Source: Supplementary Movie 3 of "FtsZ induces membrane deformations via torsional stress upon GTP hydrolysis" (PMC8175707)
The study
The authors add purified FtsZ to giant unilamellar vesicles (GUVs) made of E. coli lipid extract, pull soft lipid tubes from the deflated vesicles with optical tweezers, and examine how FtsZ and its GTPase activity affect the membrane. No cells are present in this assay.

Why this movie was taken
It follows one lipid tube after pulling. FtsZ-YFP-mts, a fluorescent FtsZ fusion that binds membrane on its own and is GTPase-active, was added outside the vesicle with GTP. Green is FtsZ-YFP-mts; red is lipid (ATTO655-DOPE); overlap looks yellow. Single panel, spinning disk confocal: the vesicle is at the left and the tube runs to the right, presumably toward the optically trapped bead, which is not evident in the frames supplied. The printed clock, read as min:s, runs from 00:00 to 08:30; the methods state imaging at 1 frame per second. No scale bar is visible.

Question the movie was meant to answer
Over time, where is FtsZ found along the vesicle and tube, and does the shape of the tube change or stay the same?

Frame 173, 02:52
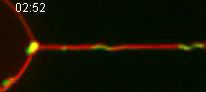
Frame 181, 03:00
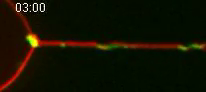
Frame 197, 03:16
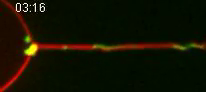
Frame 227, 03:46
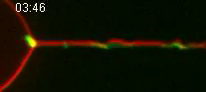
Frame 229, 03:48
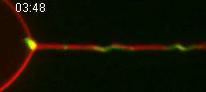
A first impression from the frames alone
Some neck swings and tube-coat reversals fall at nearly the same second. The notes give times that line up. The neck assembly changes flank around 02:53 to 02:54 while the mid-tube bend inverts by 02:55. It returns near 03:02, and the bend inverts between 03:02 and 03:03. It is on the opposite flank by 03:35, when the mid-tube coat reverses and the distal coat inverts by 03:36. If real, twist or axial rotation may be shared along the tube through membrane that looks bare and straight, so the coats would not be fully independent. This is a post-hoc observation. The mid-tube coat reverses often, and some reversals (03:09, 03:13) have no matching neck swing, so chance coincidence is quite possible.

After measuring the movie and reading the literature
Neck swings and tube bends coincide by chance
On one membrane tube carrying patches of the bacterial protein FtsZ, the clump at the tube's base and the bent patches farther along flip sides now and then, but they flip together no more often than chance predicts.

The first reader noticed that the FtsZ clump at the base of a pulled lipid tube changes side at nearly the same second as bent FtsZ-coated stretches farther along reverse, and asked whether twist passes through the bare membrane between them. Two tests the idea needs cannot be run here: no marker shows whether the bare stretch turns, and no second tube in the movies has both a visible neck clump and freely reversing coats.

The single events are real. The clump moves from the lower to the upper flank between frames 172 and 174, returns between 182 and 183, and goes up again over 211-217. The mid-tube bend reverses at 176, 184 and 216, the distal coat at 186 and 217.

The coincidence is within chance. Inside the reader's window two or three of three neck flips lie within two frames of a mid reversal, depending on threshold, where shifted controls give 1.6 to 2.0; three of six mid reversals there have no neck partner. Over 165 frames, 5 of 10 neck flips fall within one frame of a mid reversal (4.1 expected, p 0.42) and 8 of 10 within two (6.1 expected, p 0.077). That lean is the strongest neck-mid event count in favour. It is not matched by a consistent sense of turning (5 of 8), by neck-distal pairs (0 of 10, 1 of 9, 0 of 18) or by triples (0, 1, 0). Continuous shape signals are unrelated; one late-window test reaches p 0.057.

The shape test detects the link between the two halves of the mid coat, and 20% injected coupling in 96% of trials. The event test is weaker: coupling in half of the flips is found only 43% of the time. Strong coupling is excluded on this tube; weak or occasional coupling is not.

The neck changes partly have an ordinary source. FtsZ spots travel along the vesicle edge and join or leave the clump, which shrinks just as it changes flank around frames 209-214. That ring sliding and merging causes the swing is inferred. The mid bend forgets its shape within about four seconds, which suits a soft bend reorienting. General physics adds that a bare fluid bilayer cannot hold static twist.

The paper shows this tube as four stills in Fig. 2b and does not discuss reversals or their timing. Its rod picture assumes torque along a tube. For this one tube I conclude chance coincidence, about 87% likely.

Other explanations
1. Shared twist or axial rotation through bare membrane (about 5%). For: 2-3 of 3 neck flips in the window lie near a mid reversal; a distal flip at 217 lies beside the third; 8 of 10 overall at one threshold; the source paper's twisted-rod picture. Against: counts within chance, no consistent sense (5 of 8, 4 of 6, 8 of 14), triples 0, 1, 0, null continuous tests. A 2D projection cannot by itself show rotation.
2. Common vesicle, stage or focus motion (about 4%). For: tube start jitters 1-3 px between frames. Against: it would create coupling and none is found; local detrending leaves the null.
3. Tension changes as rings join or leave the neck, weakly affecting coats (about 4%). For: clump area falls from about 90 to 50 px over frames 208-214. Against: size of neck change is unrelated to size of mid or distal change (R2 0.001 each).

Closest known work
Nearest: PMC8175707 (source, opened): same tube and coat, torsion inferred from helix shape and pitch, no event timing. PMC5979038 (keyword passages opened): treadmilling FtsZ-YFP-mts rings on flat bilayers; filaments within a ring called synchronised; nothing found on separate coats on a tube. PMC6355196 (keyword passages opened): simulated dynamin coat puts torque on membrane in fission; cites Roux 2006 on twisting (not opened). PMC9407364 (keyword passages opened): a membrane tube takes the helical shape of a rotating flagella bundle inside it; no separate outer coats. Searches found no report of coordinated reversals of separate coats on a fluid tube. What is left as new: nothing positive; only an unreported null for one tube.

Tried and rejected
Event coincidence at three thresholds and several windows, sense of flips, triples, lagged R2, differenced signals, absolute changes, phase velocities, high-pass and local detrending, separate colour channels, a late window. Smallest p values in the main movie 0.057 and 0.077 among dozens of tests. Movie 4 gave apparent far coupling (R2 0.25); after local detrending it stayed strong late on in green (0.33) and the sum (0.21), with p 0.013 for the earlier sum, but was absent in red. The cause was not found; it concerns a tube coated almost throughout, so it says nothing about passage through bare membrane. Scoring was automatic, not blinded by eye.

